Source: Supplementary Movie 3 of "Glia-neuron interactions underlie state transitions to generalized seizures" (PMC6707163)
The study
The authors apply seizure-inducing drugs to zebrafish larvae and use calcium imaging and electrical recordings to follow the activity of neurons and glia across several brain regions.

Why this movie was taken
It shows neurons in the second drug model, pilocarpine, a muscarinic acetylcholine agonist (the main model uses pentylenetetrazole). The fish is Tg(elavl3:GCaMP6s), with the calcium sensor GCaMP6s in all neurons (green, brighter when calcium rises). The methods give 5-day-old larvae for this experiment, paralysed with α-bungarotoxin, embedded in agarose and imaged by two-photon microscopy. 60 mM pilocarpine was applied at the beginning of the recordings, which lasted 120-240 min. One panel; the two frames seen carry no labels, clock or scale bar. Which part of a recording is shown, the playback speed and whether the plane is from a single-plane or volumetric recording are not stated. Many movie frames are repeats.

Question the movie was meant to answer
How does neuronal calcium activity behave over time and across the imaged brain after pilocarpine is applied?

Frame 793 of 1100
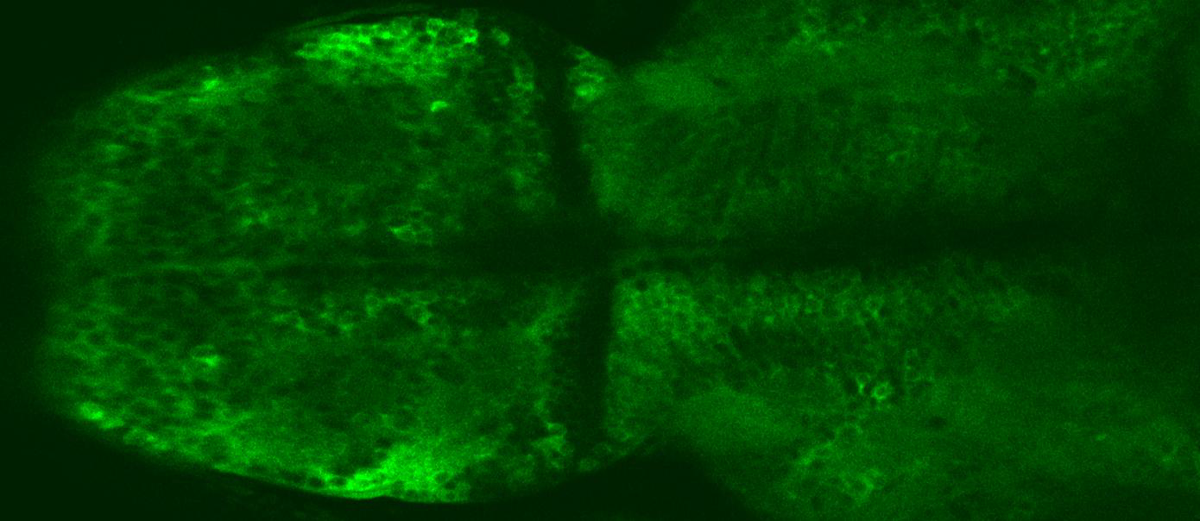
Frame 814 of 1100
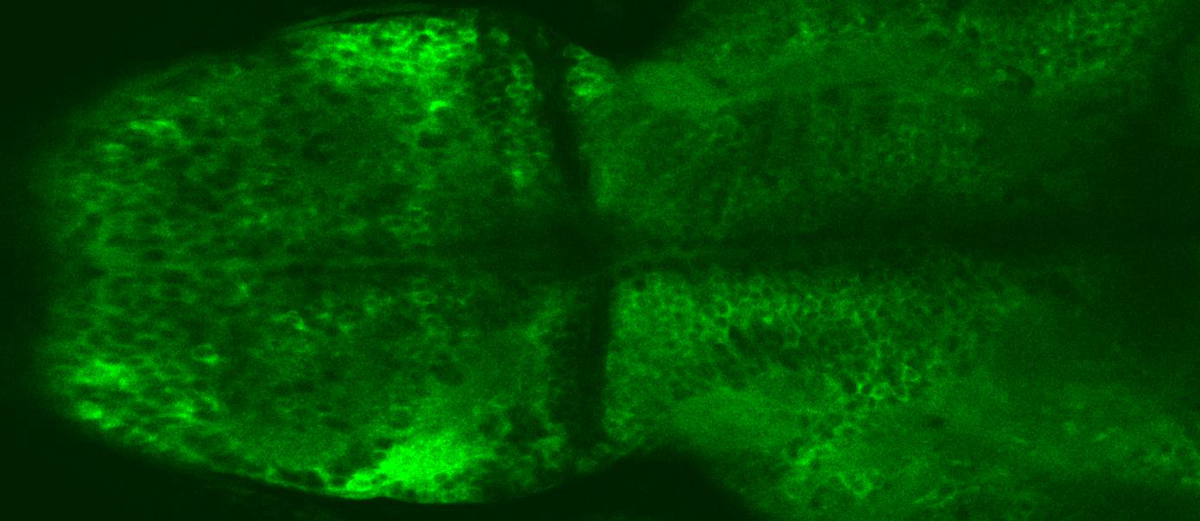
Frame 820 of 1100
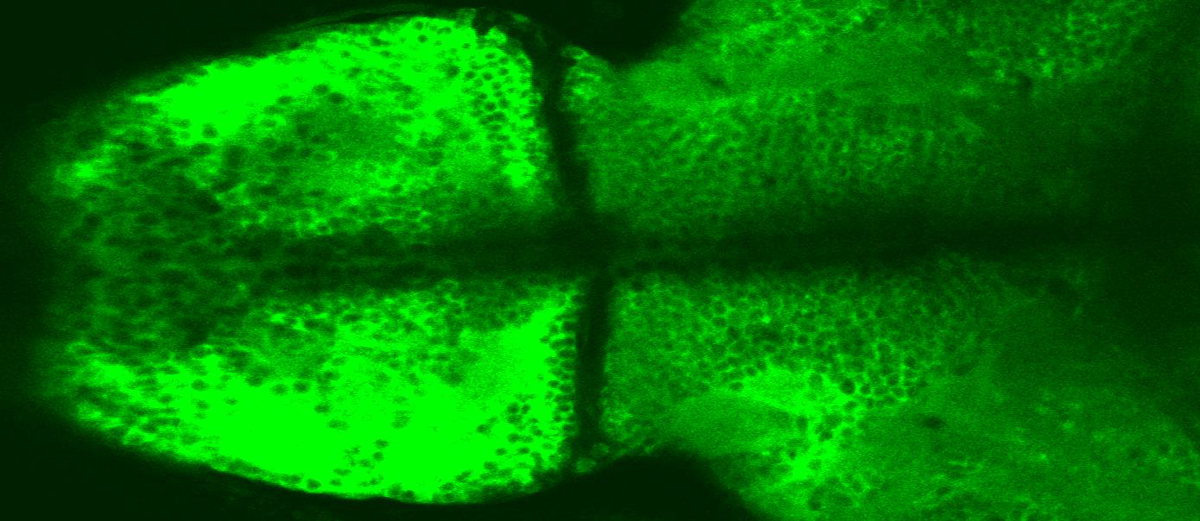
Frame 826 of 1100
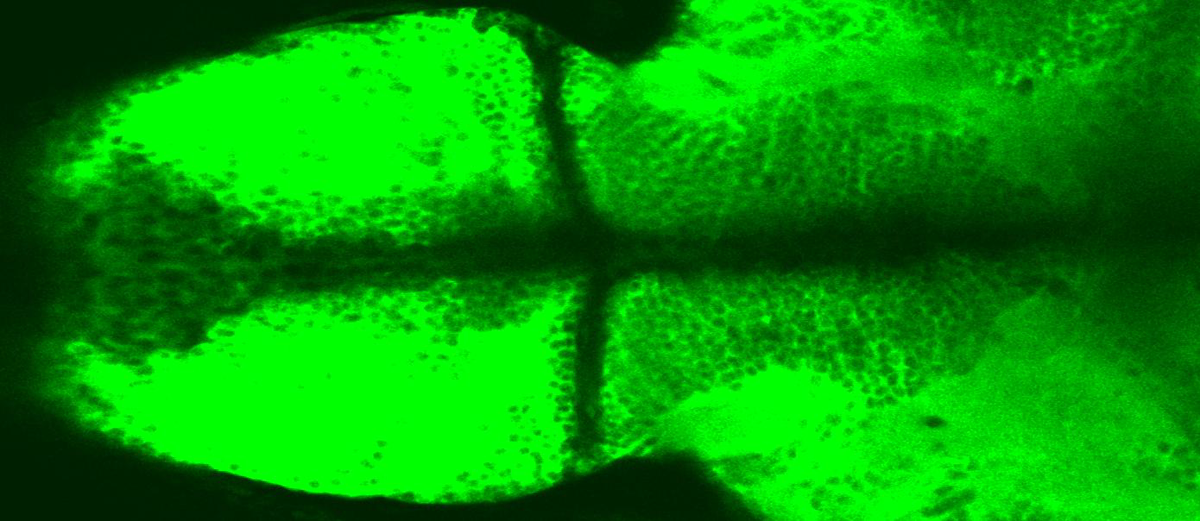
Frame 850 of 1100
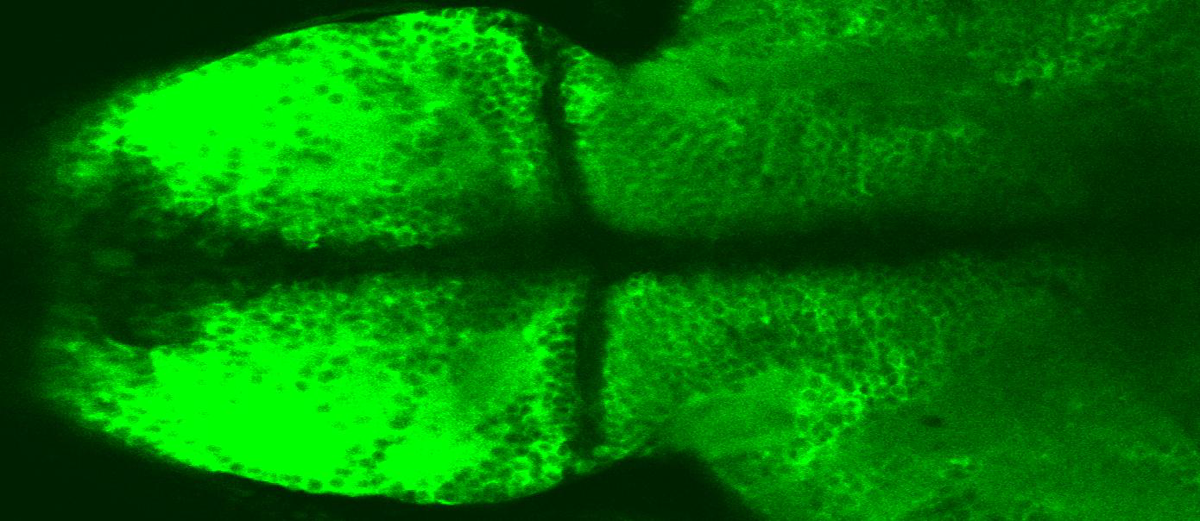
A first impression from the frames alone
The active territory inverts after the first event: rear focus before, front core after. Seen: before the event the rear lateral cluster and wedge dominate and bursts there are tightly bilateral. After it (877-958) the rear sinks while a front lateral core in each hemisphere holds nearly flat to about 910, then flickers without an obvious common left-right rhythm. Inference: the circuit that led ignition is silenced, while the late-recruited one keeps firing and loses bilateral coupling. Slow clearance alone does not explain a flat hold followed by collapse and refilling. This could be a persistent focus, or a region with weak post-event inhibition.

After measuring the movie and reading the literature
Front forebrain stays calcium-bright but still after seizures
In one fish, after a pilocarpine seizure the front outer forebrain stayed bright with calcium while the rear part that had led the seizure faded, but at first nearly all of the forebrain sites measured were still, and flickering returned only later, in front and rear alike.

What cannot be tested comes first: there is no voltage record, no known time per frame and one fish, so the cause of the pattern is inferred.

The inversion itself is seen. Before the first seizure front and rear lateral telencephalon are about equally bright and the rear gives tightly bilateral bursts (left-right correlation 0.97). Around frame 910 the front is at 133/159 grey levels above background and the rear at 55/50, in both hemispheres. The front was also brighter in the first 200 frames, and the optical plane drifts around the event, so part of the contrast is a return to an earlier layout or view.

The average front signal holds flat to about 910, but this average hides a mixture. Of 379 usable front bins, 177 stay within 10%, 150 fall by more than 10% and 82 rise by more than 5%; in rear 253 of 327 fall by more than 10%. After the second event front and rear hold equally over the few frames available, so the selective hold is shown for one of two events. The front-brighter, still aftermath is shown for two of two.

The main correction is that a bright front is not shown to be a bursting front. During 877-903, 654 of 708 usable telencephalic bins are still, compared with 145 of 870 just before the event and 96 of 814 at 951-977. Matching brightness does not remove this. Quiet with slow calcium clearance is the simplest account, but tonic firing or depolarisation block would look the same, and the rising bins favour something active in part of the territory. The tectum is no help: it was already near this threshold early in the movie.

Flicker then returns at about 905 in both fronts and 909-919 in the rears. It is not motion. The claimed loss of front bilateral coupling is not shown: it fell from 0.63 well before the event, and the values just before and after (0.14, 0.28) have wide overlapping intervals. The clear loss is in the rear, 0.97 to 0.33. The rear still leads the second event at 20% rise, though by only one kept frame at half-rise on the left, so it was not silenced for good.

The PTZ movie has no bright front hold. The paper's pilocarpine raster shows quiet after one seizure and no held telencephalon. Post-ictal quiet and a separate forebrain are known in PTZ larvae (PMC9139036). What remains new is a front/rear difference inside the telencephalon in one fish.

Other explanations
(1) First reader: the front keeps firing and loses bilateral coupling; about 0.15. For: strong front flicker after about 905, slightly before rear. Against: 346 of 381 front bins still during the hold. Loss of coupling across the event is not shown: intervals before (-0.23-0.46) and after (0.03-0.57) overlap widely, and the fall from 0.63 happened earlier. These intervals are too wide to prove no change. (2) Tonic firing, depolarisation block or a spreading-depolarisation-like front state; about 0.2. For: smooth plateau, some bins rising. Against: no voltage, no slow travelling front isolated, rear is equally still. (3) Focal-plane change as main cause; about 0.1. For: the midline gap closes before the event and reopens after it; texture matches poorly at the tip (0.45) and midbrain (0.63), and only moderately in left front (0.59). Against: right front 0.81, about 1 px shift; the same territory fades continuously. (4) Clipping or sensor saturation; <0.05. 15-20% of front pixels are clipped, but unsaturated and brightness-matched bins agree.

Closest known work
Nearest: PMC9139036 (opened), PTZ in GCaMP6s larvae: low-amplitude post-ictal activity and rostral regions (telencephalon, habenula) functionally split from caudal ones. Same: post-seizure quiet, forebrain separate. What is left as new: the front/rear difference inside the telencephalon, and high calcium without fluctuation, in pilocarpine, in one fish. PMC6424556 (opened): PTZ seizures start in telencephalon and spread backwards; no post-ictal subregions found in the passages read. PMC13550772 (opened): larval post-ictal reduction of activity, glycinergic, within an hour. PMC8044138 (opened): seizures trigger spreading depression in mouse cortex; analogy only. PMC11333333 (opened): pilocarpine larvae, no regional calcium in the passages returned. PMC13607438 and PMC10809036 (not opened): spreading depression after generalised seizures; terminal spreading waves in calcium imaging.

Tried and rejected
Rejected: motion as the source of flicker; clipping as the source of the hold. Withdrawn after checking: whole-brain quiet (tectum test uninformative) and a selective front hold after event two (rear holds too). Undecided: whether front coupling changes across the event. Single exponential fits front poorly, but rear fits are degenerate, so it does not separate them. Only every second movie frame was decoded.

